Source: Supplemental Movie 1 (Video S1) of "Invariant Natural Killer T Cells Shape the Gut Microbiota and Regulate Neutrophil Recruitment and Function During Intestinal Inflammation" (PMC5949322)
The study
The authors give mice dextran sodium sulfate (DSS) in drinking water to induce colitis, and ask how invariant natural killer T cells, gut microbes and neutrophils affect the disease.

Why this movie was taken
It is the baseline (day 0, no DSS) recording for imaging the colon microvasculature in a living, anaesthetised LysM-eGFP reporter mouse. The colon is brought out through a midline incision, held under a coverslip and superfused with atropine. Green is eGFP; the paper identifies circulating neutrophils as round, brightly green cells. Red is PE-anti-CD31, injected intravenously to label the vasculature. Single multiphoton view, 512 x 512 pixels, one image every 1.5 s, 3 min, clock at top left. No scale bar in the frames; the venules chosen in the study were about 35–60 µm wide. The authors call a neutrophil adherent if it interacts with the vessel wall for 30 s or more.

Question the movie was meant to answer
In the colon without DSS, where are the green cells relative to the vessels, and how do they behave over time?

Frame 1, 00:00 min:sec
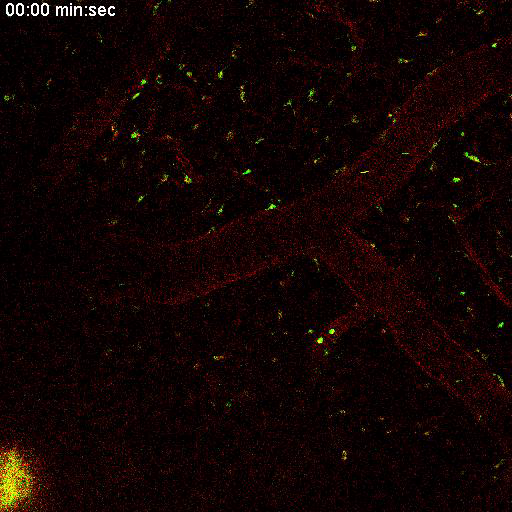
The colon wall is drained by venules, whose endothelium carries CD31 and is the usual site where circulating neutrophils leave the blood. In resting tissue, most neutrophils are known to be swept past by flow, while a few are slowed by selectins or held by integrins. Inflammation raises endothelial adhesion molecules and chemokines, so more cells roll, arrest and emigrate. This baseline recording asks how much of that occurs without DSS.

Anti-CD31 outlines a wide, branching vessel, probably a venule, with a smaller branch joining its lower limb. Its lumen is nearly free of bright, round cells. Two thin eGFP streaks inside the upper limb are probably blood-borne leukocytes moving so fast that the laser catches each on only a few scan lines. Two round, bright cells, the best neutrophil candidates, sit in or beside the small branch; one frame cannot show whether they are adherent.

Most eGFP-positive cells lie outside the large vessel, many of them irregular or elongated. LysM also marks monocytes and macrophages, so these are probably partly resident myeloid cells, though some may occupy faintly labelled capillaries. The large patch bright in both channels may be autofluorescence, so I would not count it as neutrophils.

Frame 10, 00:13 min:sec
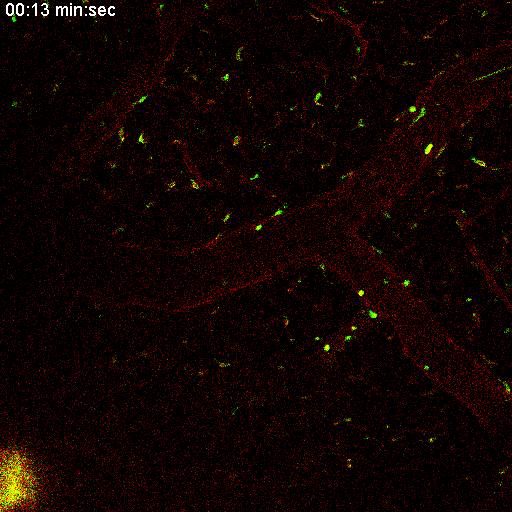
Neutrophils are entering the wide vessel from its small side branch, the direction expected of a tributary draining into a venule. Round, bright eGFP cells appear in the branch in files, and a second group shifts from its far end to its mouth in a few seconds. These cells stay round instead of smearing like the fast streaks, so they are probably rolling or carried by slow flow in a narrow lumen. One of the first two cells, or successive cells stopping there, holds the same site at the far end for 13 s, still short of the 30 s criterion.

The nearly empty lumen at the start was only a momentary state: round cells now lie along the walls of the wide vessel, several absent a second or so earlier, so they are arrivals, not established adherence. Selectin-mediated slowing could explain their wall position. Outside, the irregular eGFP cells mostly keep their relative positions as the tissue shifts slightly, supporting resident myeloid cells.

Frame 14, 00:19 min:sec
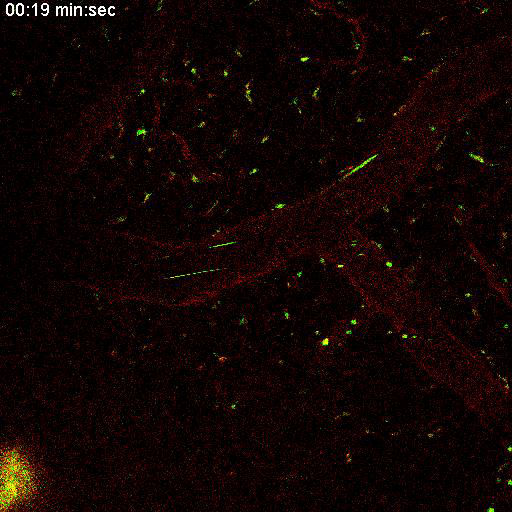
Neutrophils are now separating into three speeds, and most contacts with the wide vessel's wall are brief. The round cells along its walls at 00:13 are nearly all gone or replaced within one to a few seconds, as expected if weak selectin bonds slow cells without integrin arrest, although frames this far apart cannot trace individuals. A cluster at the fork also came and went.

Other leukocytes are in free flow: two leave thin streaks within the lumen of the common trunk. A third, beside the upper limb's wall, leaves a thicker, steeper streak, so it probably travels more slowly, as blood does near endothelium.

A few cells do stay. The bright site at the far end of the side branch is occupied at 19 s, and cells near its mouth have held for about 6 s, moving only with the tissue. An elongated cell on the upper wall of the trunk also persists; it could be adherent or perivascular. None has yet met the 30 s criterion.

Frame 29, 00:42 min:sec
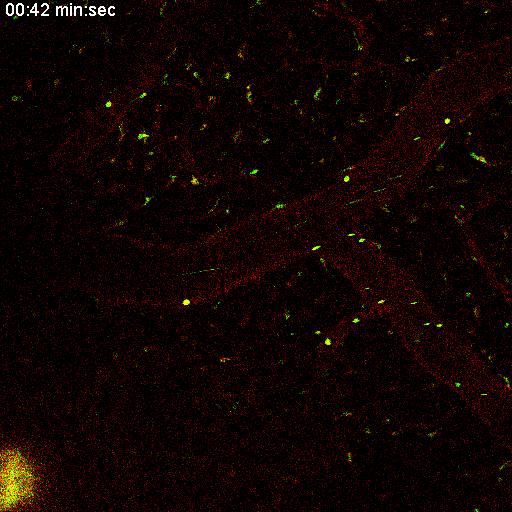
At 42 s the contrast sharpens: two sites in the side branch hold neutrophils while the wide venule's wall keeps turning its cells over. A bright cell is present at the branch's far end in every image, moving almost only with the tissue, even as extra cells crowd beside it at 34 s and leave. If it is one cell, it now passes the 30 s criterion, suggesting integrin-mediated arrest, although slow flow or narrow fit could also trap it. Its neighbour near the mouth dims at 39 s without its site emptying, so it has probably held since about 12 s and is just reaching 30 s.

In the wide venule, round neutrophils touch the wall at 24 and 30 s, are largely gone by 34–39 s, then appear along both walls and at the fork at 42 s. Such short contacts fit transient rolling, with uneven delivery. The elongated cell on the trunk's upper wall never shifts, so I favour a perivascular myeloid cell.

A second, fainter vessel across the tissue from the trunk also carries round neutrophils. One stops there at about 37 s and is still in place at 42 s, so far only a pause.

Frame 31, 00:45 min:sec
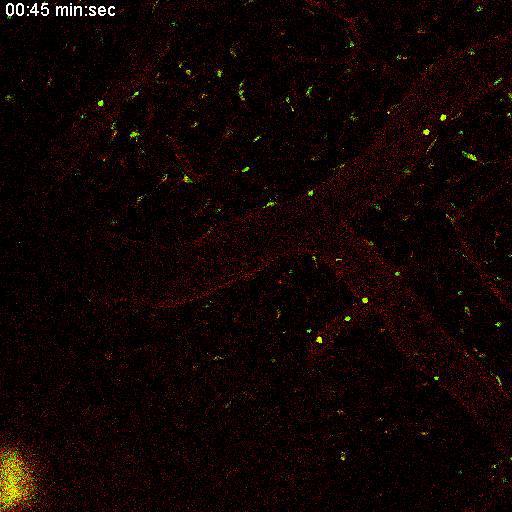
Neutrophils keep turning over along the wide venule, while those in the side branch look more settled. The round cell at the branch's far end is still there at 45 s, displaced only as far as the surrounding tissue, which adds to the case for arrest or trapping. The smaller cell just outside the branch and the one near its mouth fade at 43 s and reappear at the same sites by 45 s. A stationary eGFP cell elsewhere in the tissue also dims and returns, so a brief focal shift explains the fading better than departure and replacement. On that reading the near-mouth cell has now held for about 33 s, past the 30 s criterion.

Focus alone does not explain the venule. Its round cells thin out at 43 s, then mostly occupy new positions at 45 s: two near the lower wall of the upper limb, one on the trunk's upper wall and one along the lower limb. Rolling and fresh delivery would both fit, but no individual can be followed across the gap. These brief contacts do not yet show stable adherence.

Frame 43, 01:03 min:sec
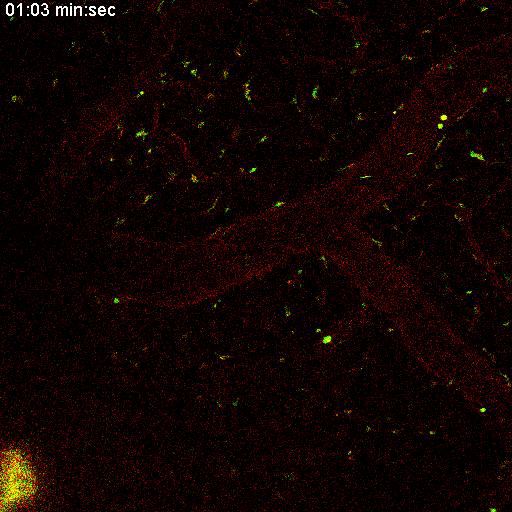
Neutrophils keep passing through the side branch in bursts while one site at its far end stays occupied. A cluster crowds that end at 51 s, a similar one sits at the mouth by 54 s, and by 1:03 the branch is almost empty downstream. The far-end site has now been filled in every image for about a minute, favouring arrest or trapping, though its broader profile at 1:03 could be a second cell alongside or a replacement. The near-mouth cell, held for about 34 s, is gone at 48 s while the small cell beside the branch remains visible, so it left: its arrest was reversible.

In the wide venule, round cells at the wall are still replaced within seconds. Two near the upper limb's lower wall at 1:03 occupy almost the same place as at 45 s, but that wall lacked them at 1:00, so they are new arrivals, probably marginated or rolling. Streaks in all limbs show fast flow continuing beside them, so these contacts do not reflect stalled blood.

In the second, fainter vessel, the neutrophil that stopped at 37 s holds until 49 s, then slides along at probably 3–7 µm/s by 51–52 s. That fits a short stop between slow rolling steps.

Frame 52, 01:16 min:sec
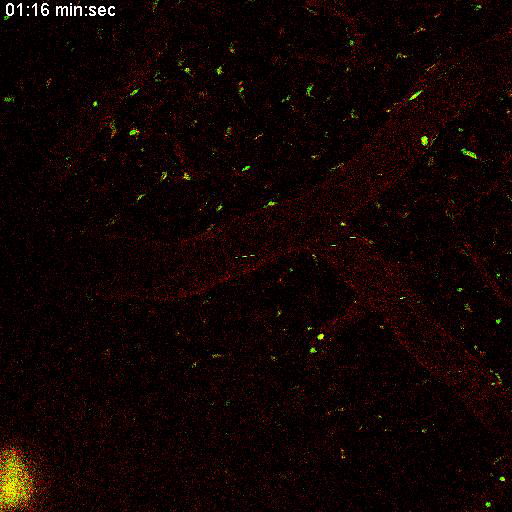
One neutrophil continues to hold in the side branch while others pass it and drain into the venule. The far-end site is filled in every frame and its occupant moves almost only with the tissue, so if it is a single cell it has stayed about 76 s. Its profile narrows to one compact cell, so the broad shape at 1:03 was probably a companion that left. A bright cell appears midway along the branch at 1:07 and one reaches the mouth by 1:09, a step suiting slow rolling or sluggish flow; a new neighbour appears upstream at 1:16. The branch is therefore still open, which weakens simple plugging and favours adhesion.

In the venule, the two upper-limb cells are gone by 1:06, and round cells then appear briefly at the fork, lower limb and upper wall. A contact far along the trunk's lower wall is filled from 1:06 to 1:09, about 3 s, and gone by 1:10, well short of 30 s. Streaks show fast flow continuing, so wall contacts remain mostly transient.

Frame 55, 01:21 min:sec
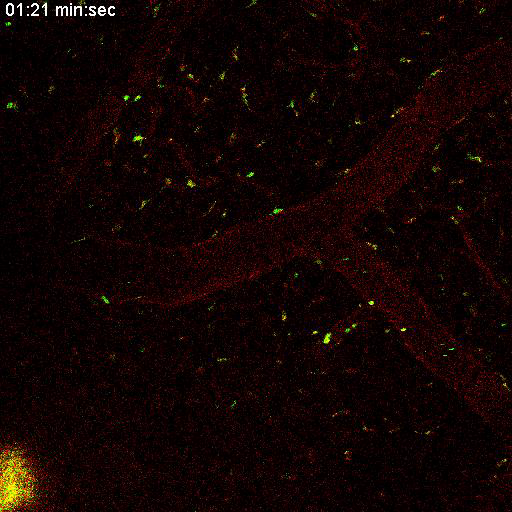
Neutrophils are rolling, or being carried slowly, through the side branch toward the venule, and this burst can almost be followed cell by cell. One round cell lies just downstream of the far-end site at 1:18, probably the same cell is midway at 1:19, and a cell stands at the mouth by 1:21 with two more behind it. Each 1.5 s step covers about a third of the venule's width. If that venule is 35–60 µm wide, the speed is roughly 10 µm/s, within the rolling range known from other venules and far slower than the fast streaks.

The far-end site is still filled at 81 s, but a cell waiting upstream merges with it as another appears just downstream at 1:19. My case for one arrested cell is therefore weaker: successive cells could pause there.

In the venule, the upper-limb wall cells present at 1:16 are gone by 1:18, while the perivascular candidate on the trunk stays. Wall contact there remains transient.

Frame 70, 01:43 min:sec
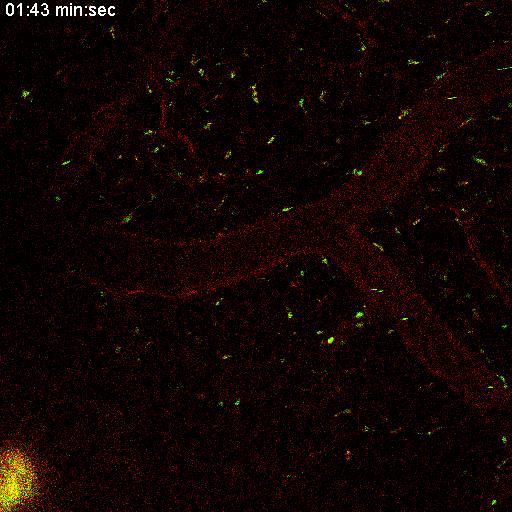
Neutrophils reach the wide venule in a burst and are then cleared, so its wall still mostly gives brief contacts. Round cells line the lower limb at 1:24, gather at the fork and lower limb by 1:28, thin out by 1:33 and are nearly gone by 1:36, while streaks show that fast flow continues. A contact on the trunk's lower wall at 1:28 has no counterpart at 1:30–1:31, and the one at 1:33 is probably another cell, so each stayed only briefly.

In the side branch, the far-end site stays filled to 1:43. A burst reaches the mouth at 1:24, and two of its cells remain there: their sites are filled from about 1:25 to 1:43, roughly 18 s. They are pausing longer than the cells of the 1:21 burst, as if caught by the wall while the rest drained past, but not yet for 30 s.

Outside, several myeloid cells dim or vanish at 1:24, are back by 1:27, and several fade again at 1:43 as a capillary loop reappears. That reversible pattern fits tissue moving through the focal plane, not migration. The trunk's perivascular candidate persists throughout.

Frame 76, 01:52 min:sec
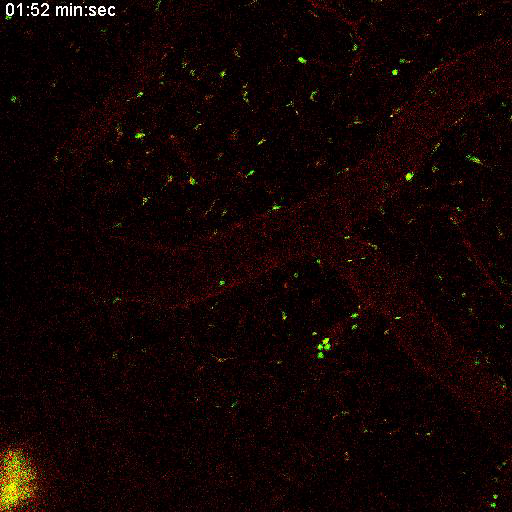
Neutrophils are bunching again at the far end of the side branch: the site there stays filled to 112 s, others appear just upstream at 1:51, and about four round cells are packed there at 1:52. This fits a slow or adherent cell holding up those behind it in a narrow lumen, or simply another burst arriving. The two cells near the mouth keep their places, dimming at 1:51 as the trunk's perivascular candidate also dims. They have now paused about 27 s, just under the criterion.

In the wide venule, wall contacts remain short. A cell on the upper wall beside the fork at 1:46 is gone by 1:48, and another takes nearly the same place at 1:51 but is absent at 1:52. The trunk's lower wall carries three contacts at 1:51; by 1:52 two of them are gone and a bright cell lies nearer the fork, probably a new arrival from upstream rather than one moving against the flow.

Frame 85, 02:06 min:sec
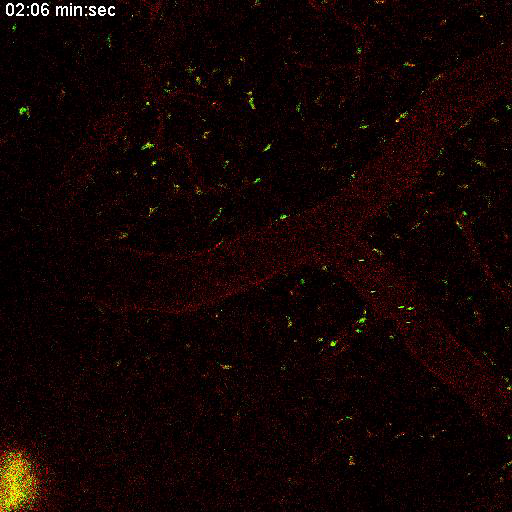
Two neutrophils near the mouth of the side branch now probably qualify as adherent. Their sites have been filled at nearly every sampling since 1:25, about 40 s, and they move almost only with the tissue, even as others arrive beside them at 1:54–1:57. Integrin-mediated arrest is likely, although the lower cell is hard to resolve at 1:54, and replacement or a position just outside the lumen remains possible.

The bunch at the far end breaks up within about 5 s. By 1:57 one compact cell is left there and the rest have probably moved toward the mouth; by 2:00 the passers-by have cleared. The remaining cell was therefore not a complete plug, and its isolation through 2:06 favours a single held cell over this stretch.

In the wide venule, wall contacts still turn over: two round cells in the upper limb at 2:03 are gone by 2:06. One site far along the trunk's lower wall stays filled for about 8 s. Streaks in the lower limb at 2:06 show fast flow continuing, so sustained adhesion remains sparse and local.

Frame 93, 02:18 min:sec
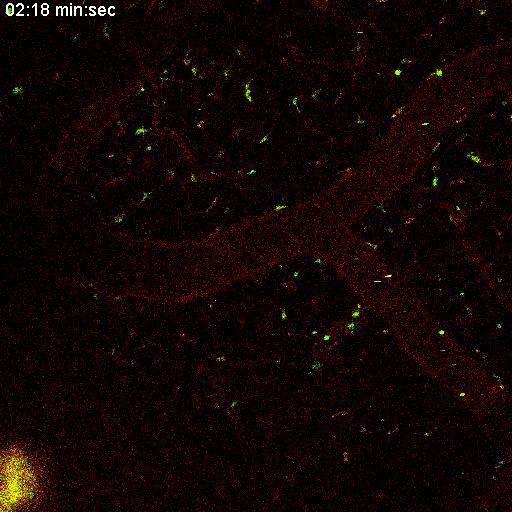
Neutrophils held in the side branch stay put while other leukocytes keep moving through the venule. The two sites near the mouth remain filled to 2:18, about 53 s, which strengthens the case for adhesion, though replacement between frames is still possible. The far-end cell also holds, now about 21 s since it was last isolated. No new bunch crosses the branch in these frames. A bright cell stands where the mouth meets the venule at 2:07 and is gone by 2:10, so it was probably only passing.

In the upper limb, wall-side cells change position or vanish from frame to frame. At 2:16, thick, steep streaks and thin, flat ones share the lumen, suggesting slower leukocytes, perhaps near the wall, beside faster ones in central flow.

Two similar streaks lie along a capillary loop at 2:10 and are absent by 2:12. They are probably blood-borne cells, so not every eGFP signal outside the large vessel is resident myeloid.

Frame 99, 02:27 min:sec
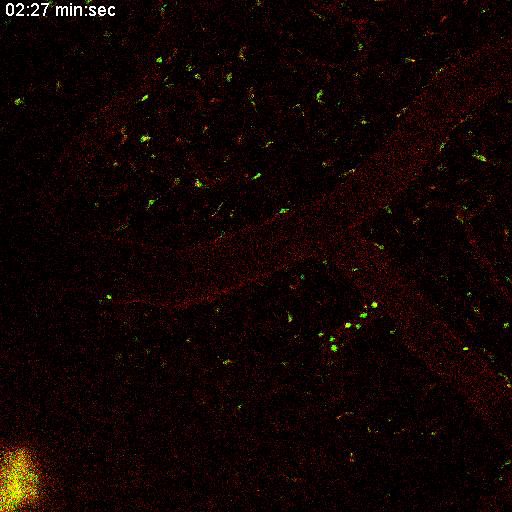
The neutrophil held at the side branch's far end leaves as another burst arrives. Its site had been filled in every image since 00:00, about 140 s, and still is at 2:21. By 2:22 two round cells stand just downstream and two more wait upstream, and at 2:24 the site is empty. Its release shows that a hold this long was still reversible, and jostling by the arriving cells may have helped. The burst itself moves slowly: a bright cell upstream at 2:19 creeps closer by 2:22 at probably 2–5 µm/s, if the venule is 35–60 µm wide. Others bunch midway by 2:25, and by 2:27 one stands at the mouth. Fainter cells at the vacated site at 2:25–2:27 are probably newcomers.

The upper near-mouth site has now been filled for about 62 s, supporting adhesion. The lower one blurs into passers-by at 2:24–2:25, so replacement is possible there.

In the venule, wall contacts remain brief. A probable pairing shows one cell moving away from the fork along the trunk's lower wall (2:25–2:27), as expected if both limbs drain into the trunk.

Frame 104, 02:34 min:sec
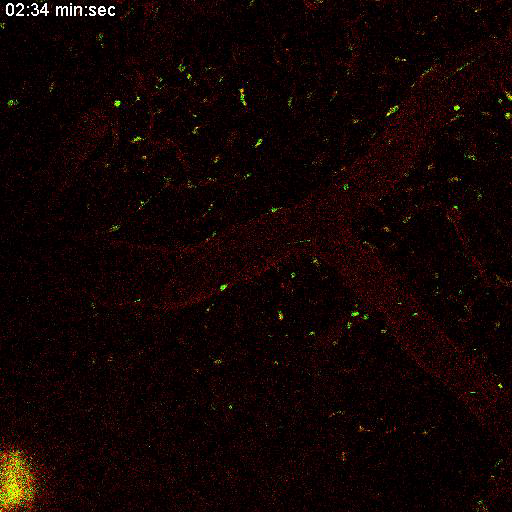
Neutrophils clear out of the side branch, and its far-end site no longer retains any. As the burst drains, round cells line the mouth and adjoining venule wall at 2:30–2:31, and by 2:34 those have gone. Bright cells lie just upstream of the vacated far-end site at 2:28 and just downstream at 2:30–2:31, and no cell stays there. At 2:33–2:34 the far half of the branch holds no bright cell, although a dimmer neighbour outside it remains visible, so focus alone is an unlikely explanation. The earlier long hold therefore probably depended on that one cell rather than on a narrowing that traps every passer-by.

The upper near-mouth site is different: allowing for tissue drift it is still filled, now about 69 s, and remains the best adherence candidate. The lower one merges with passers-by at 2:28–2:30, then re-emerges in place.

On the trunk's lower wall, probably one cell moves away from the fork at 2:30–2:31, roughly 15–30 µm/s, supporting drainage that way and transient rolling. It is gone by 2:33, and another cell occupies that wall at 2:34. Streaks show fast flow alongside.

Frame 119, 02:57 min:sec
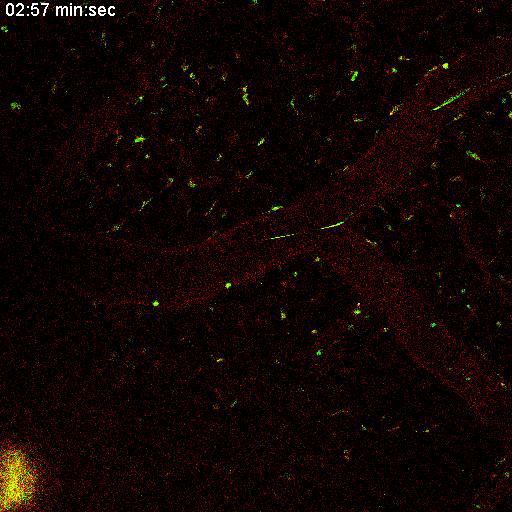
The venule wall keeps turning its neutrophils over while one side-branch site stays occupied. Thick, short profiles crowd the upper limb's lumen from 2:39 to 2:45 and are gone by 2:49. They are probably slower cells, perhaps rolling on the wall above or below the focal plane, whereas long, thin streaks at 2:54–2:57 show fast central flow.

On the trunk's lower wall, the cell at 2:57 lies almost where others lay at 2:34 and 2:52, but the site empties between, so these are successive arrivals.

The side branch passes another small burst at 2:42. A cell then appears by 2:48 just upstream of the former far-end site and is still there at 2:57, about 9 s, so neutrophils can pause there again. The upper near-mouth site, faint at times when stationary tissue cells also fade, has now been filled for about 92 s. The lower one is only dimly visible after 2:46, so I cannot tell whether its cell stayed. Without DSS, prolonged adhesion thus looks local to this branch, with no convincing emigration seen.

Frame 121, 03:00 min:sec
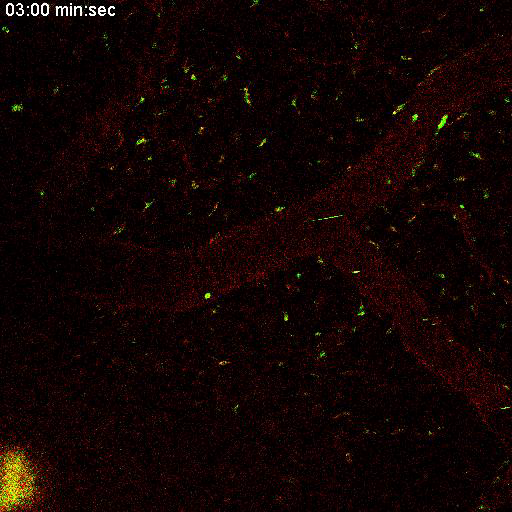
Neutrophils are still trading places along the venule wall as the recording ends. In the upper limb, probably one round cell follows the upper wall toward the fork over three images at roughly 10–27 µm/s, which fits selectin-mediated rolling. A cell on the opposite wall at 2:58 has gone or faded by 3:00, when a thick, elongated profile appears farther upstream. On the trunk's lower wall, both cells seen at 2:57 are lost as bright contacts by 3:00, and the one then present is probably a new arrival.

In the side branch, the upper near-mouth site is still filled, now about 95 s, while a cell beside it at 2:58 leaves. Over that time its occupant has crept about 3–6 µm downstream relative to stationary tissue cells, which fits one adherent neutrophil slowly crawling or slipping. The newcomer near the far end has held for about 12 s.

Two bright cells outside the venule fade or disappear after 2:57 while their neighbours stay, so they were probably carried along capillaries. Without DSS, then, most venule contacts are brief, prolonged adhesion is confined to a few cells in the side branch, and I see no convincing emigration.

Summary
Neutrophils travel through this colon microvasculature in fast flow, in brief wall contact and in a few longer pauses. Fast leukocytes leave thin streaks in the venule from 00:00 to 03:00, so blood keeps flowing. Round cells touch the venule wall and are mostly replaced within seconds (00:45, 02:18, 03:00), as expected if selectins slow them without integrin arrest. The clearest cell pairings give roughly 10–30 µm/s, if the venule is 35–60 µm wide, and move toward the fork in the upper limb and away from it in the trunk. The streaks lean as expected for both limbs draining into the trunk, if the laser scanned from top to bottom.

The small side branch delivers neutrophils in bursts (00:51, 01:21, 01:52, 02:27), and a few cells stop there. Its far-end site was filled in every image from 00:00 to 02:21 and emptied by 02:24 as a burst arrived. A near-mouth cell held from about 00:12 to 00:46. The upper near-mouth site stayed filled from about 01:25 to 03:00, and a lower one for most of that time. A second, fainter vessel also carries slowly rolling cells, one of which stopped for about 12 s (00:37–00:49). Outside, many irregular eGFP cells keep their relative positions, probably as resident monocytes or macrophages, and dim reversibly as tissue shifts through focus. In DSS-treated colon of the same reporter, neutrophils are round and brighter, and macrophages irregular and dim (PMC9802210).

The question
Largely answered for this field. Without DSS, most eGFP cells lie outside the large vessel. Many are irregular and stay put; a few are probably in capillaries. Bright, round neutrophils are mainly in the venules and the side branch. Wall contacts in the wide venule are mostly transient (00:45, 01:43, 02:18, 03:00). Holding beyond 30 s was clear only in the side branch: about 140 s at the far end, about 34 s and 95 s near the mouth, and less certainly at a lower near-mouth site, if each was one cell. I saw no convincing emigration. The study's day-7 DSS movie shows roughly four times as many bright eGFP profiles per image, but that is one field of each.

Three minutes in one focal plane cannot exclude slow emigration, and 1.5 s intervals prevent secure tracking in the wide venule. Surgical exposure itself induces P-selectin-dependent rolling in cremaster venules (PMC4396399). Anti-CD31 could affect emigration, although C57BL/6 mice without CD31 show little defect (PMC2628736).

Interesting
1. The side branch holds neutrophils longer than the wide venule (00:00–02:21, 01:25–03:00). Low shear, a narrow lumen or locally higher adhesion molecules could explain this. The held cells creep a few micrometres downstream relative to the tissue, which suggests adherent crawling or slipping. I am fairly sure of the pattern, but not the cause. Faster volumetric imaging with a plasma tracer, P-selectin and ICAM-1 staining, and β2-integrin blockade would separate these.

2. The far-end neutrophil lets go at 02:22–02:24, just as a burst reaches it, after several earlier bursts passed without moving it. Jostling may break weakened bonds, or the timing may be chance. I am fairly sure of the bursts and the departure, less so of the link. Imaging upstream at higher frame rates, with flow measured, would test this.

3. Elongated eGFP cells line the venule, including one on the trunk's upper wall throughout. They could be perivascular macrophages that monitor the vessel or guide neutrophil exit. I am fairly sure they are stationary, but unsure of their identity or location. Z-stacks with Ly6G, F4/80 and CX3CR1 markers would establish both; macrophage depletion would test function.

